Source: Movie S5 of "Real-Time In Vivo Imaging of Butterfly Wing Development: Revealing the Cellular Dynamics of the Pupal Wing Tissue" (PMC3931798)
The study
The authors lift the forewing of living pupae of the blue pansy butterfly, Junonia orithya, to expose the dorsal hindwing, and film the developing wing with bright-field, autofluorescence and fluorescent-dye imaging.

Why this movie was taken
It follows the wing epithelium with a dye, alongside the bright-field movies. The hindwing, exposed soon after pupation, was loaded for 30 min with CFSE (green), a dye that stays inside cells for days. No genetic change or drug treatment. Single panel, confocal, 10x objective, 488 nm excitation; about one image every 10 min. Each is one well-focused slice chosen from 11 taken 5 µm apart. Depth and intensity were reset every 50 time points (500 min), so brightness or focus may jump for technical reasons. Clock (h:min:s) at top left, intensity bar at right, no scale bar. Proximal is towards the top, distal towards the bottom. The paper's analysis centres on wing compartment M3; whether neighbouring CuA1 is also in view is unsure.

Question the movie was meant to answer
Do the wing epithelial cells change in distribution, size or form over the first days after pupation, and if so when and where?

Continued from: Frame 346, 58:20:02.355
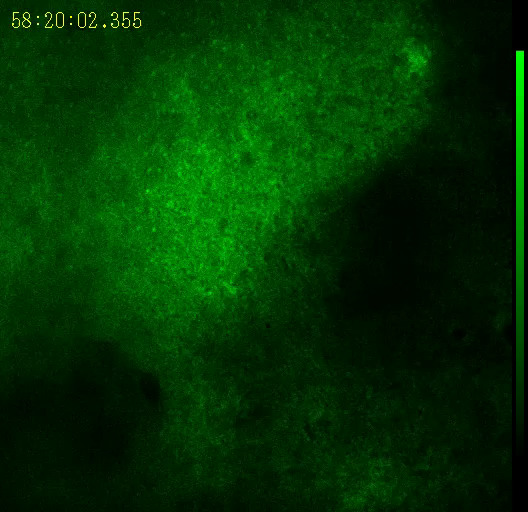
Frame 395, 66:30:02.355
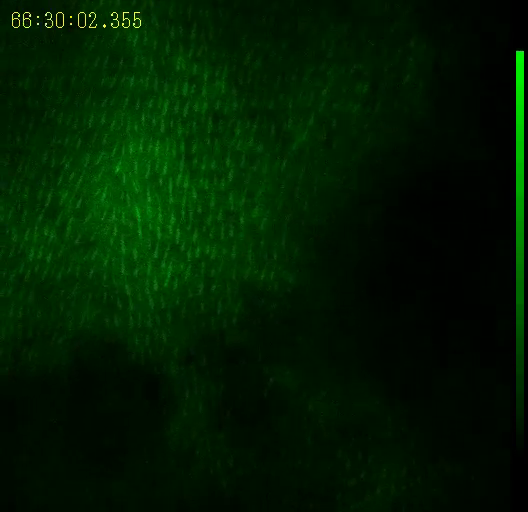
Scale cells are now growing out of the epithelium, giving the clearest change in cell form so far. The small CFSE-bright spots first seen at 58:10 to 58:20 in the proximal and central wing multiply and by about 59:20 fall into regular cross-wing rows, which are plain by 61:00. They become short rods by 62:30 and lengthen into slender processes with their long axes roughly proximodistal, fastest up to about 64:30 and more slowly after. Because this happens progressively, spot by spot and with no reset due, growth explains it better than a focal change.

Dyed cytoplasm is probably filling each projection; in other butterflies, actin bundles and microtubules support this elongation. Supporting cells probably form the diffuse background. The rows strongly support my earlier scale-precursor reading, and scale cells can now be told apart, though by their projections rather than by body size.

Distally, short rods with the same orientation are faintly visible by 64:30, so outgrowth may start later there, or poor signal hides it. The wing keeps contracting, with brief displacements away from the dark patch at 59:00, 62:00 and 63:00, and the central tissue slides a further four to five cell spacings toward the dark-patch side. Overall dimming fits dye loss and changing focus; I see no sign of division.

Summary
The pupal hindwing epithelium is a cohesive sheet that patterns scale precursors among supporting cells, contracts and deforms, then shapes the precursors into scales. At 0:00 its dye-filled cells formed a dense, largely undifferentiated mosaic around a dark patch that is possibly a prospective eyespot centre. From about 1:40 distally, and 2:30 proximally and centrally, gaps opened between cells; proximal and central gaps had almost closed in place by 13:50, distal ones later. Even packing then held until about 28:00, when it became irregular. Cross-wing files were hinted at beside the probable vein by 31:40, reached the central wing by 34:40, were strongest around 38:00 to 39:40, survived the 41:40 reset and faded from view by 46:30. From about 36:00 the sheet deformed, shortening by roughly 13% between centre and distal cluster by 49:50, then moved proximally and toward the dark patch. From 42:50 brief, near-hourly displacements showed that the wing was contracting. Small projections appeared from about 58:10, formed rows by 59:20, became rods by 62:30 and were slender proximodistal processes by 66:30. CFSE peaked at 0:40 and declined overall, probably through bleaching, leakage and turnover. No division could be followed, but ten-minute sampling and weak signal cannot exclude it.

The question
Partly. Form changes most convincingly: projections emerge from about 58:10 and lengthen to 66:30 in the proximal and central wing, progressively and with only one reset near the start. Distribution also changes, from the irregular mosaic at 0:00 to cross-wing files by 34:40 and clear rows of projections from 59:20, although the movie cannot show whether cells moved into line or aligned cells became distinguishable. The early gaps suggest a temporary change in packing, but one chosen slice cannot exclude depth drift. Cell size is not answered: outlines are unresolved, and spot size varies with focus. Distal timing is uncertain because signal there is weak.

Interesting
First, the early opening and closure of gaps could reflect cells bunching under a buckled cuticle and evening out again. In forewings of this species epidermal cells seem clustered under a wavy cuticle at 6 h, but clusters are hard to recognise under the smooth cuticle at 12 h (PMC13255644). A stress response to loading and exposure, or focal drift through loosely packed deeper levels, is also possible. Membrane-labelled z-stacks, in wings exposed at different times or left unloaded, would test it.

Second, cross-wing files appeared about a day before projections, suggesting that rows are set well before outgrowth; in another butterfly, cells align by 18 h and scale buds elongate by 36 h (PMC8320941). I am moderately confident of the order, less of the interval, because the files fade from view between. Tracking nuclei with a live DNA dye, then staining for a scale-precursor marker, would show whether cells migrate into rows and when they divide.

Third, the contractions begin to show after the files form and continue through early outgrowth. The fixed pits do not follow them and regions move unequally, so they belong to the tissue; undyed bright-field wings of the same study move in repeated bursts too, so the dye is probably not the cause. Whether they help stretch or order the sheet is a guess. One-minute imaging would give their true rate, and slowing them would show whether rows and outgrowth depend on them. Outgrowth also looked later distally, but signal there is poor.

